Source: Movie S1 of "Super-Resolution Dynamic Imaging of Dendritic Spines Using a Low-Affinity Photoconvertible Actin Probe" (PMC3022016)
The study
The authors use live single-molecule localization microscopy (PALM) to film the actin cytoskeleton of dendritic spines in cultured rat hippocampal neurons over many minutes.

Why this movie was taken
It records a dendritic segment of a mature living neuron (27 days in vitro) under baseline conditions, in medium with 1 µM TTX to reduce synaptic activity and no stimulation. The neuron expresses ABP-tdEosFP, an actin-binding peptide fused to a photoconvertible fluorescent protein, which binds F-actin reversibly. Single panel; each image is built from the positions of single molecules detected in 2000 camera frames of 25 ms (50 s). The colours (black, red, yellow, white) appear to show increasing density of detections; no colour key is given. Successive movie frames are 2.5 s apart in a sliding window, so neighbouring frames share most of their data; total 12.5 min. Field width 12 µm, no scale bar; small text at bottom left appears to give camera frame numbers. Stage drift was corrected with fiducial beads.

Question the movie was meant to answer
How, if at all, do the shape, position and actin distribution of the dendritic protrusions change over minutes without stimulation?

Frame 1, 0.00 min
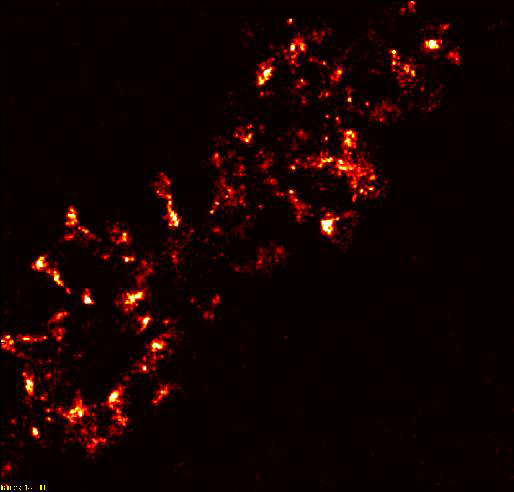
This mature hippocampal dendrite carries spines, small protrusions that typically receive excitatory synapses: a bulbous head joined to the shaft by a thin neck. Actin filaments give spines their form. In other work, most spine F-actin turns over within about a minute, with assembly at the membrane balanced by cofilin-driven disassembly and myosin contraction, while a smaller stable pool persists. A spine can therefore hold its shape while its filaments are replaced, or change shape if that balance shifts locally. Because ABP-tdEosFP binds and unbinds, fresh probe can keep reporting F-actin. With TTX blocking action potentials, the movie asks how much remodelling continues without stimulation, though spontaneous transmitter release probably persists.

At the start, F-actin is concentrated in discrete foci along the dendrite's flanks, while parts of the shaft between them give few detections. Several protrusions on one flank appear to be spines about 1 µm long: one has a dense tip continuing into a narrow, beaded strand, and another a cluster joined to a thin, straight, neck-like strand. Isolated dense spots may be spine heads whose necks hold too little labelled actin to see, or actin patches in the shaft. This single 50 s average cannot yet show movement or turnover.

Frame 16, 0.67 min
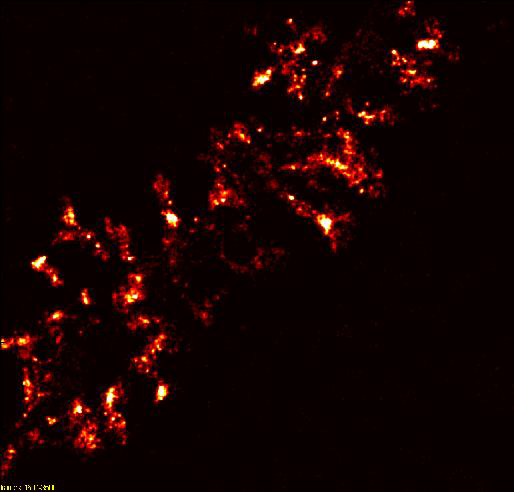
The dendrite keeps its overall layout while F-actin is redistributed within individual protrusions, as expected if local assembly and disassembly continue without action potentials. The densest foci stay within roughly 0.1–0.2 µm of their starting places. On the opposite flank from the slender spines, a formerly isolated focus becomes linked to a strand running toward the shaft and gains faint outward extensions, which supports reading it as a spine head with a neck. Its larger neighbour changes from a broad, branched patch into a more continuous band. Farther along, a diffuse patch condenses into a short strand, perhaps by new polymerisation or bundling.

Among the slender spines, one beaded strand loses its inner end while its tip stays dense, and the straight neck-like strand becomes a shorter cluster. Necks and weaker patches thus seem to vary more than dense heads, though sparse sampling of molecules could exaggerate this. The 50 s averaging blurs the speed of these changes, and persistent foci do not prove that the same filaments remain.

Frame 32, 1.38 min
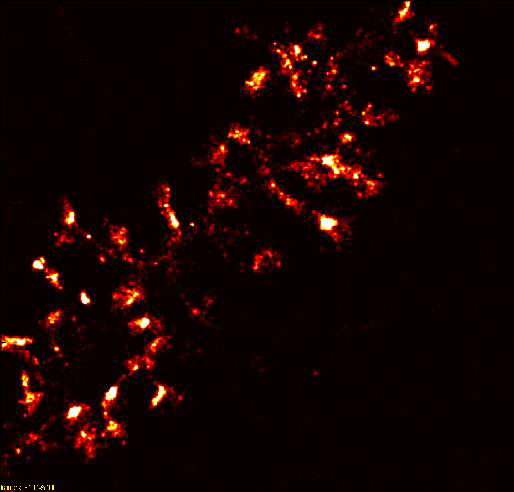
The spines keep remodelling F-actin around cores that hardly move, and the two images share only about 10 s of their 50 s of data, so most of the change is newly sampled. The linked head keeps its dense core while its faint outward extensions shrink, suggesting short-lived filament outgrowths that were disassembled or pulled back. Its neck stays traceable and becomes clearer near the shaft, further supporting a single spine.

In the larger neighbour, F-actin gathers into a dense centre as the arm on one side thins, leaving a separate small focus. Nearby, a diffuse patch gradually becomes a ring about 0.6 µm across, possibly a small head with actin concentrated at its rim, though sparse detections could mimic a ring. Toward the far end of the dendrite, a short strand appears beside a dense focus, consistent with new polymerisation or bundling.

Several foci gain detections while other patches lose them, so a uniform change in photoconversion cannot explain everything; local filament turnover or probe exchange probably contributes.

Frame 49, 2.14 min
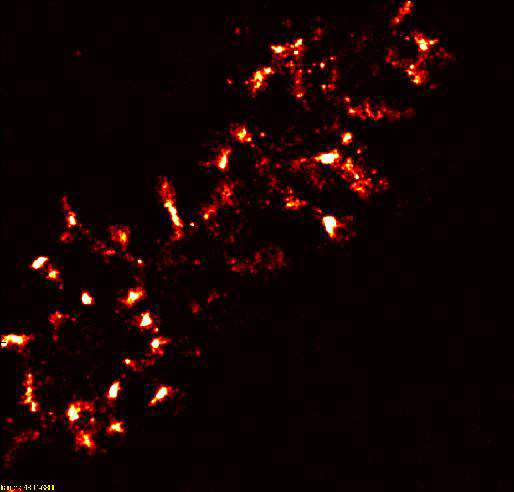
F-actin is being concentrated in some protrusions and lost from others, which favours local control of filament assembly over a dendrite-wide change. On the slender-spine flank, a diffuse patch condenses by about 1.7 min into a compact rod that then persists, consistent with new polymerisation or bundling of existing filaments. A nearby slender spine extends its dense actin along its long axis.

On the opposite flank, the linked spine's neck strand breaks up from about 1.65 min into a small residual cluster, while its head stays dense and gains a faint loop on its outer side. The neck itself probably persists, with fewer filaments or too few bound probes to trace. The larger neighbour keeps its dense core as its shaftward patch thins. Farther along, a short curved patch lengthens to about 1.5 µm, perhaps by filament growth.

The earlier ring spreads into a faint patch about 1.3 µm long, so reading it as a small head with an actin rim now looks doubtful; it may be a transient actin meshwork or sparse sampling.

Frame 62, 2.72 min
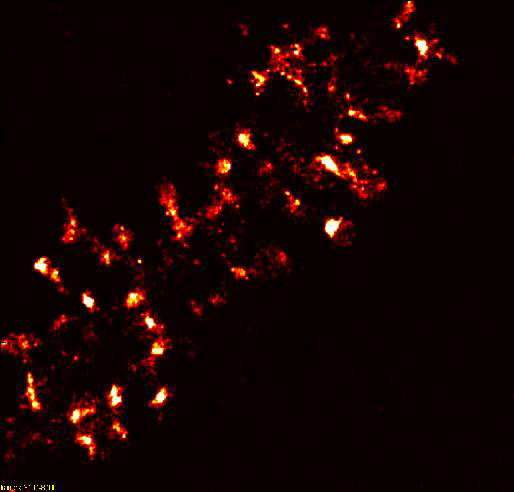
The spines are dismantling or loosening some dense F-actin arrays while building others within about half a minute, so a dense bundle need not be stable. On the slender-spine flank, the compact rod weakens from about 2.4 min and becomes a rounder cluster, while the focus beside it gains density. The nearby slender spine keeps its long outline, but its bright axial actin becomes diffuse and broader near the base, as if a bundle were being severed or unbundled, though fewer bound probes would look similar.

On the opposite flank, the larger neighbour's core elongates outward into its peripheral patch as its shaftward arm fades, probably through local polymerisation or actin flow. The linked head becomes more compact and keeps its faint outer loop.

Toward the far end, a beaded arc about 1 µm long emerges from about 2.3 min and persists, perhaps a newly assembled or bundled strand. The patch that had lengthened to 1.5 µm now splits into a denser inner piece and a faint outer one, so its apparent growth was not sustained.

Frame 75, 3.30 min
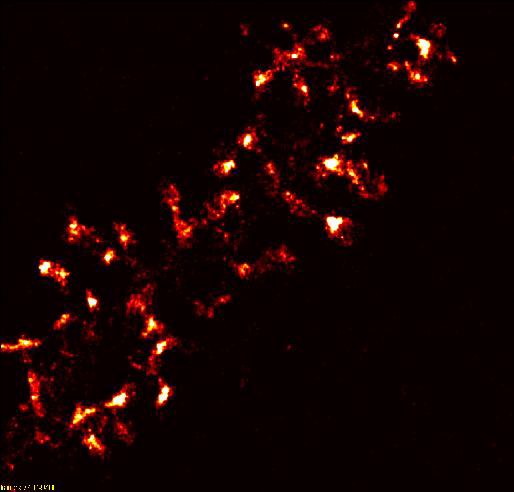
The dendrite rebuilds F-actin along a weakened spine neck while other strands come apart, so filament loss there was reversible. From about 3.0 min, the residual cluster between the linked head and the shaft lengthens toward the head, and by 3.3 min a thin strand nearly rejoins it. This supports the earlier view that the neck persisted, with refilling probably by polymerisation or inflow of filaments.

The larger neighbour's core rounds up again, so its outward elongation was brief. At the far end, the beaded arc breaks up to leave mainly a focus near one tip, making it a transient strand.

Near the opposite end, an upright focus becomes an oblique rod by about 3.0 min, pointing toward a neighbouring cluster, and a diffuse patch condenses into a line about 0.9 µm long; both suggest filament alignment or new growth. Meanwhile a dense focus beside the shaft loosens. Many foci share a shift of under 0.1 µm, probably residual drift rather than spine motility.

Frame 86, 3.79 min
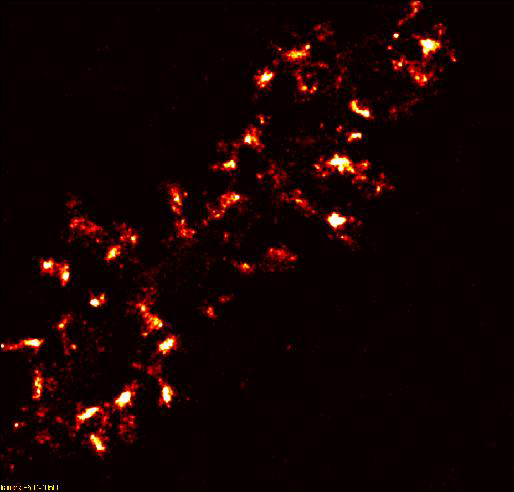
The neuron keeps refilling and consolidating F-actin at some sites while loosening it at others, so the weakened neck's recovery was not just a momentary fluctuation. That neck strand remains traceable close to the linked head through this interval. The head stays dense, but its outer loop thins to a few patches, suggesting that peripheral filaments are shorter-lived than the core. The larger neighbour's core broadens outward again while its outer patch thins, perhaps as filaments flow inward or disassemble at the edge.

Near the end of the dendrite with the oblique rod, a strand about 1 µm long shortens by roughly a third by 3.6 min and becomes narrower, consistent with compaction or loss from one end. A nearby dense focus acquires a thin, tapering extension toward the adjacent cluster, perhaps a filament bundle. Elsewhere, one focus spreads into a faint band and another opens into a loop by about 3.7 min, though sparse detections could mimic a loop.

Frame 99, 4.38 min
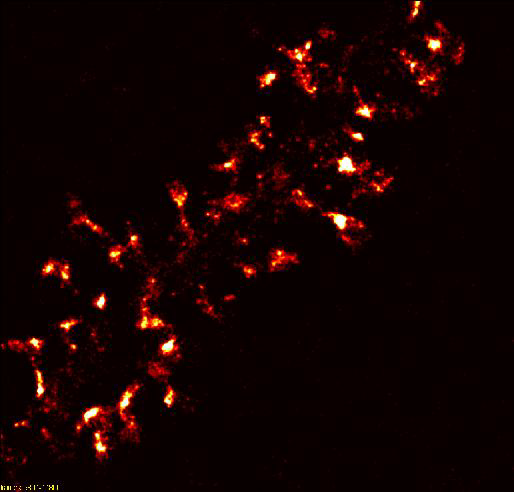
The spines again concentrate F-actin at their cores while peripheral filaments come and go. In the linked head, a pointed extension grows toward the neck strand from about 4.1 min and nearly meets it, while the thinned outer loop fills in again. Filaments therefore return along much the same outer edge, perhaps assembling beneath the head membrane, with the dense core sitting off-centre near the neck. The larger neighbour loses its shaftward arm and its core rounds up, consistent with disassembly or contraction there.

On the slender-spine flank, two loose clusters resolve into a flared head about 0.5 µm wide tapering into a thin strand, a typical spine form. Nearby, a diffuse patch narrows into a line about 0.8 µm long, probably by bundling. Elsewhere a short rod becomes a rounder focus trailing a thin strand. The loop seen at 3.7 min closes into a band by about 4.1 min, so it was not a lasting structure.

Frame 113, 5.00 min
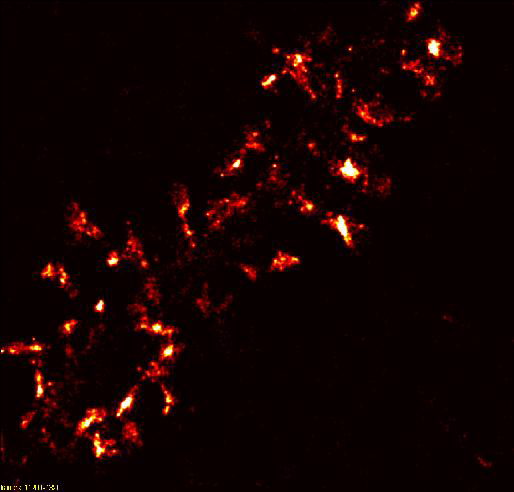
The dendrite is redistributing F-actin within its heads, and even a dense core can be dispersed quickly. In the linked head, the core lengthens outward from about 4.5 min into a tapered wedge roughly 0.7 µm long, while the pointed extension toward the neck breaks into patches and the outer loop thins. Filaments have probably polymerised or bundled along one side of the head, though thicker probe labelling of existing filaments would look similar. The larger neighbour keeps its dense core as its peripheral patch fades.

Farther along, the focus that had carried a thin extension loosens from about 4.7 min and becomes a diffuse arc about 1 µm across, suggesting severing or unbundling; dense foci are therefore not reliably the stable pool. Nearby, a thin strand about 0.6 µm long appears as this happens.

On the slender-spine flank, the flared head dims while its narrow strand stays beaded with F-actin, and the recently formed line spreads back into a patch, so that bundling was brief.

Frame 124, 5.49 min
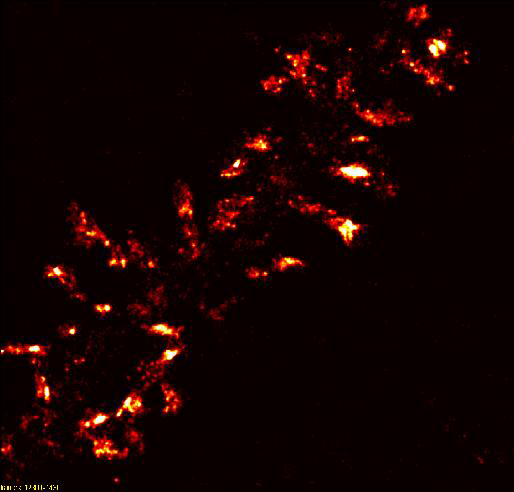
The linked spine restores F-actin continuity between head and neck while losing its outward wedge. By about 5.3 min the strand fills most of the gap and the core becomes shorter and three-cornered. Filaments may be polymerising into the neck or redistributing from the head, and the wedge's return to a compact core shows it was a brief rearrangement rather than lasting spine growth.

On the slender-spine flank, a patch extends obliquely from about 5.3 min and nearly reaches a neighbouring focus, which loses density and breaks into small spots. They may belong to one protrusion whose head–neck connection is being refilled. Across the dendrite, a compact rod loosens into a diffuse cluster, consistent with severing or unbundling.

The larger neighbour's core becomes a bar, but several distant foci stretch or split along the same axis with a shared shift of about 0.1 µm, so residual drift within the averaging window probably contributes to this change.

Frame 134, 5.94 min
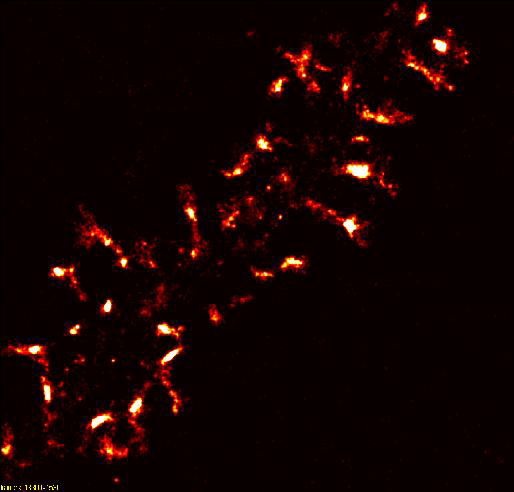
Spine F-actin now resolves into narrow strands and compact foci. On the slender-spine flank, the oblique patch joins its neighbouring focus by about 5.7 min, and that focus regathers into one dense spot. This supports a single protrusion, with a loose actin meshwork in the head and a filament-containing neck; the spot may mark its base. A nearby spine similarly shows a dense focus joined to a thin strand.

Near the oblique-rod end of the dendrite, one focus elongates into a rod, and a beaded strand about 1 µm long links it to a patch that narrows. Meanwhile, the diffuse actin running from that rod to another cluster fades and the cluster condenses, suggesting that filaments were bundled or disassembled and regrown along a different path. The linked head keeps its neck connection and regains a compact core.

Because many foci sharpen together after a shared shift of about 0.1 µm, reduced drift blur probably explains part of the apparent compaction, including the larger neighbour's bar becoming rounder, but not the new connections.

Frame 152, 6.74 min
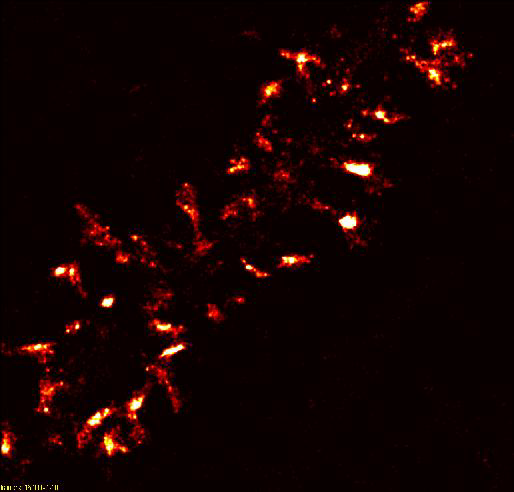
The spines keep a dense F-actin core while losing the filaments around it, and the linked spine's neck connection weakens again. From about 6.3 min its strand thins to a faint patch separated from the head, while the head's core becomes compact and round. This second loss suggests that the neck repeatedly empties and refills with filaments, or with detectable probe, without the spine itself withdrawing. The larger neighbour's core lengthens as its outer patch fades.

On the slender-spine flank, the spot that probably marked one protrusion's base disperses by about 6.5 min. A nearby spine loses its dense mid-axis focus but shows a flared head about 0.5 µm wide, tapering into a thin neck, probably because a bundle has given way to a looser meshwork.

At the oblique-rod end, an upright rod loosens into a diffuse cluster from about 6.3 min while a nearby patch condenses. At the other end, a dense focus opens into an arc as an adjacent strand gains density. These opposite changes between neighbours favour local severing and assembly over a general loss of signal.

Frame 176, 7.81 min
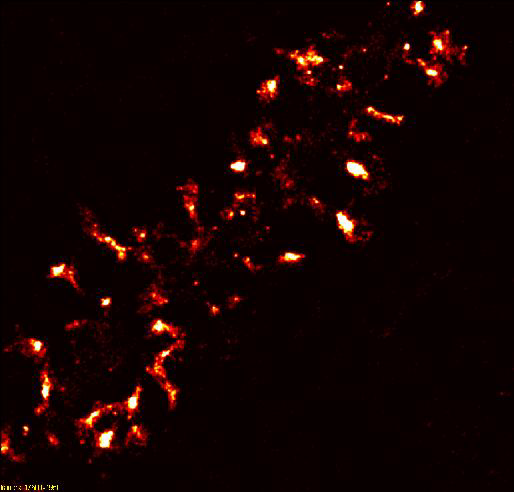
The spines reassemble dense F-actin along paths they used earlier, suggesting that lasting spine architecture guides filaments that are short-lived. On the slender-spine flank, the protrusion whose base spot had dispersed regathers it by about 7.1 min, and its loose meshwork then narrows into a beaded strand about 0.9 µm long. Bundling or polymerisation along the neck would explain this and strengthens the single-protrusion reading. The flared spine nearby keeps its head, but its thin neck becomes patchy by 7.8 min.

The linked head's core lengthens again from about 7.3 min into a wedge beside its faint outer loop, so this arrangement recurs; its neck strand remains broken.

At the oblique-rod end, the loosened upright rod re-forms by 7.1 min and persists. The oblique rod nearby shortens to a compact focus with a short upright tail, while a neighbouring rod sends a thin, curved strand toward it that nearly bridges the gap by 7.8 min, probably by polymerisation or bundling. Across the shaft, a dense short rod gradually thins and becomes continuous with a neighbouring strand, probably by unbundling and regrowth, though chance overlap could look the same.

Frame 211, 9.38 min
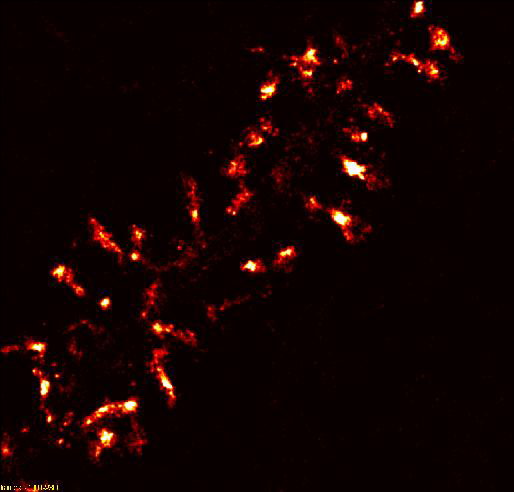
The dendrite is moving F-actin between compact foci, strands and loose meshworks while most protrusions stay in place. From about 8.35 min the linked head's wedge breaks down and its core reaches toward the neck; by 9.1 min a narrow bridge nearly rejoins them as the outer patch fills in. This further cycle of neck loss and recovery supports a lasting neck whose filaments, or bound probe, come and go. The larger neighbour keeps its dense core and regains a peripheral patch.

On the slender-spine flank, the protrusion with the beaded strand loses its faint outer end, which draws in by about 0.4 µm while a neighbouring tip hardly moves. Either the protrusion shortens or its tip loses labelled filaments. A compact focus beside the shaft loosens within about half a minute into a broad cluster, probably through severing or unbundling. Across the shaft, a weak patch condenses from about 8.35 min as the adjacent rod shortens and separates from it, consistent with local assembly or redistribution.

At the oblique-rod end, the thin curved strand fills in between its two foci into a continuous arc about 1.3 µm long by 9.4 min, as one focus loses its upright tail, while a zigzag strand straightens, probably by bundling.

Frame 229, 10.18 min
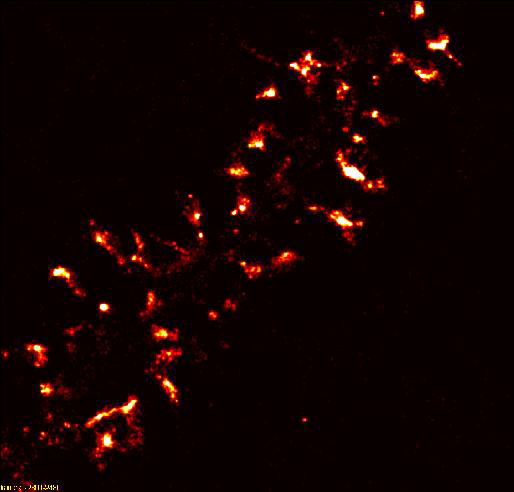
The linked spine keeps its head–neck F-actin connection while losing actin from its outer edge. From about 9.8 min the neck patch narrows into a strand that almost meets the head, and the core stays dense but lengthens along the same axis as the outer loop fades. Filaments may be aligning along the neck while the peripheral meshwork disassembles. The larger neighbour grows a new shaftward arm from about 9.7 min, at roughly 45° to the earlier one, and its outer patch gathers into small spots. Its persistent core therefore seeds or captures filaments along different paths.

On the slender-spine flank, the flared spine loses the faint outer 0.3–0.4 µm of its head by about 9.8 min, so either the head draws in or its tip loses labelled filaments.

At the oblique-rod end, the 1.3 µm arc narrows and straightens without breaking, consistent with bundling, whereas the nearby upright strand is reduced to a compact focus. Across the shaft, a beaded strand breaks into two spots by 9.6 min. At the far end, a rounded patch condenses into a bar with a thin extension from about 9.9 min.

Many foci narrow together with a shared shift under 0.1 µm, so less drift blur or fewer detections could explain some compaction, but not the new arm.

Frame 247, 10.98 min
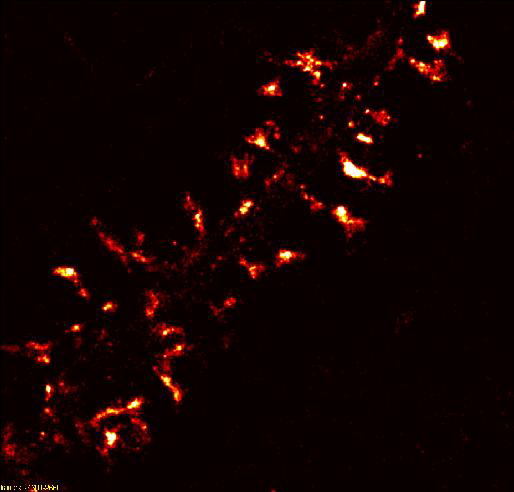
The linked spine rearranges F-actin on both sides of its neck, pulling the core inward while its periphery refills. From about 10.45 min the elongated core becomes compact and shifts toward the neck-facing side of the head, and a looser patch fills in on its outer side. The nearly continuous neck strand fades, and by 10.58 min a beaded strand appears at a steeper angle, still separated from the head. Filaments probably disassembled and regrew along a different side of the neck, or the neck itself bent slightly. The larger neighbour's core becomes joined to its peripheral spots by a thin strand, perhaps a new bundle.

On the slender-spine flank, one protrusion loses its dense focus and becomes a thin strand reaching a neighbouring cluster, while another's separate beads merge into a rod, suggesting unbundling in one and filling-in or bundling in the other.

Toward the far end, a compact focus loosens into a broad meshwork and the thin extension formed around 9.9 min disappears, while another focus sharpens into a short bar. Such opposite local changes again argue against uniform signal loss.

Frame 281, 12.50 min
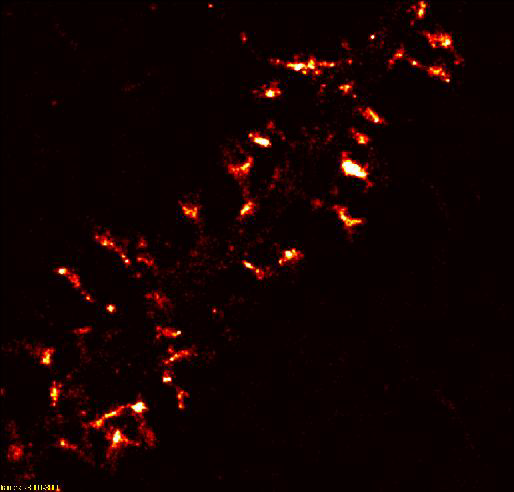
The dendrite ends with its protrusions still recognisable but their F-actin rebuilt, so architecture outlasts individual filament arrays. Near the oblique-rod end, the 1.3 µm arc loses its middle by about 11.7 min while both ends stay dense, then refills as a straight strand between them by 12.2 min, perhaps by regrowth or bundling along a retained path. A nearby rod splits into two foci by 12.0 min, consistent with severing.

In the linked spine, the neck strand fades to a faint spot and the head's core dims from about 11.25 min, leaving a curved band; even this long-lived core was not a fixed structure. The larger neighbour loses its outer arm but keeps its core.

On the slender-spine flank, the flared spine loses its inner rod and ends as a compact head about 0.5 µm across on a barely traceable neck. The protrusion that had lost its outer end draws in by about another 0.2 µm. One dense tip spreads into a beaded strand, while a star-shaped meshwork straightens from about 11.7 min into a band about 1.7 µm long.

Without stimulation, then, actin distribution changes within a minute. The protrusions keep their order along the dendrite, but the actin outlining two slender ones has clearly shortened.

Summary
This mature dendrite carries spines whose F-actin is arranged as dense cores, strands and loose meshworks. In other work, a dynamic pool of spine actin turns over in under a minute and a stable pool in about 17 min (PMC4122166). Here F-actin rearranged throughout without stimulation, around sites that remained recognisable.

The linked spine's neck strand joined its head by 0.67 min and broke up from 1.65 min. It partly re-formed from 3.0–3.3, 5.3 and 9.1 min, most continuously at about 5.6–5.9 min, with renewed losses between. The head's dense core alternated between compact and wedge forms (5.0 and 7.8 min) and dimmed from about 11.25 min. Its neighbour changed from a branched patch at 0 min into a dense core still present at 12.5 min. At the oblique-rod end, a thin strand nearly bridged two foci by 7.8 min, filled into an arc by 9.4 min, lost its middle at 11.7 min and refilled by 12.2 min. On the slender-spine flank, one protrusion's outer end drew in from about 7.8 min, and the flared spine's from about 9.4 min.

Opposite changes in neighbouring structures favour local control, probably through polymerisation, severing and bundling.

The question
Partly answered. Actin distribution clearly changes within a minute: after about 6.7 min, when drift was small, images 50 s apart with no shared data correlate at about 0.66, falling to 0.55 at 150 s. Sparse sampling lowers these values, but the slow further fall fits changing filaments around lasting sites.

Shapes outlined by actin also change. Two slender protrusions shortened by about 0.4–0.6 µm, whereas the tip of a neighbour moved inward by only about 0.2 µm over the whole movie. Without a membrane marker I cannot say whether the spines retracted or their tips lost labelled actin.

Protrusions keep their order and none clearly appears or disappears. Positions shift largely in a shared direction, mostly between about 3 and 6 min. Residual drift, dendrite movement and true motility cannot be fully separated, and probe exchange limits turnover measurements.

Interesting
First, the linked spine's neck strand repeatedly disappears and returns. The neck may hold few filaments that are often rebuilt, perhaps altering transport into the head. Recurrence near the same place is fairly certain; real filament loss is less so. A membrane marker with a second actin probe would test it, and jasplakinolide should suppress the cycles.

Second, two adjacent cores behave differently: the linked head's core sits off-centre, often with a faint outer loop, and finally fades, while its neighbour becomes denser and persists, growing shaftward arms along different paths. This could reflect differing stable actin pools or synapse positions. The contrast is clear, but its cause is speculative. Two-colour imaging with PSD-95, plus photoactivated actin to measure turnover, would test this.

Third, displacement is uneven: about 0.5–0.6 µm on the slender-spine flank and at the oblique-rod end, but about 0.25–0.4 µm toward the far end. Uniform stage drift would move everything equally, so the dendrite may deform slowly. Confidence is low because foci change shape; tracking beads alongside a membrane label, with and without myosin inhibition, would help.

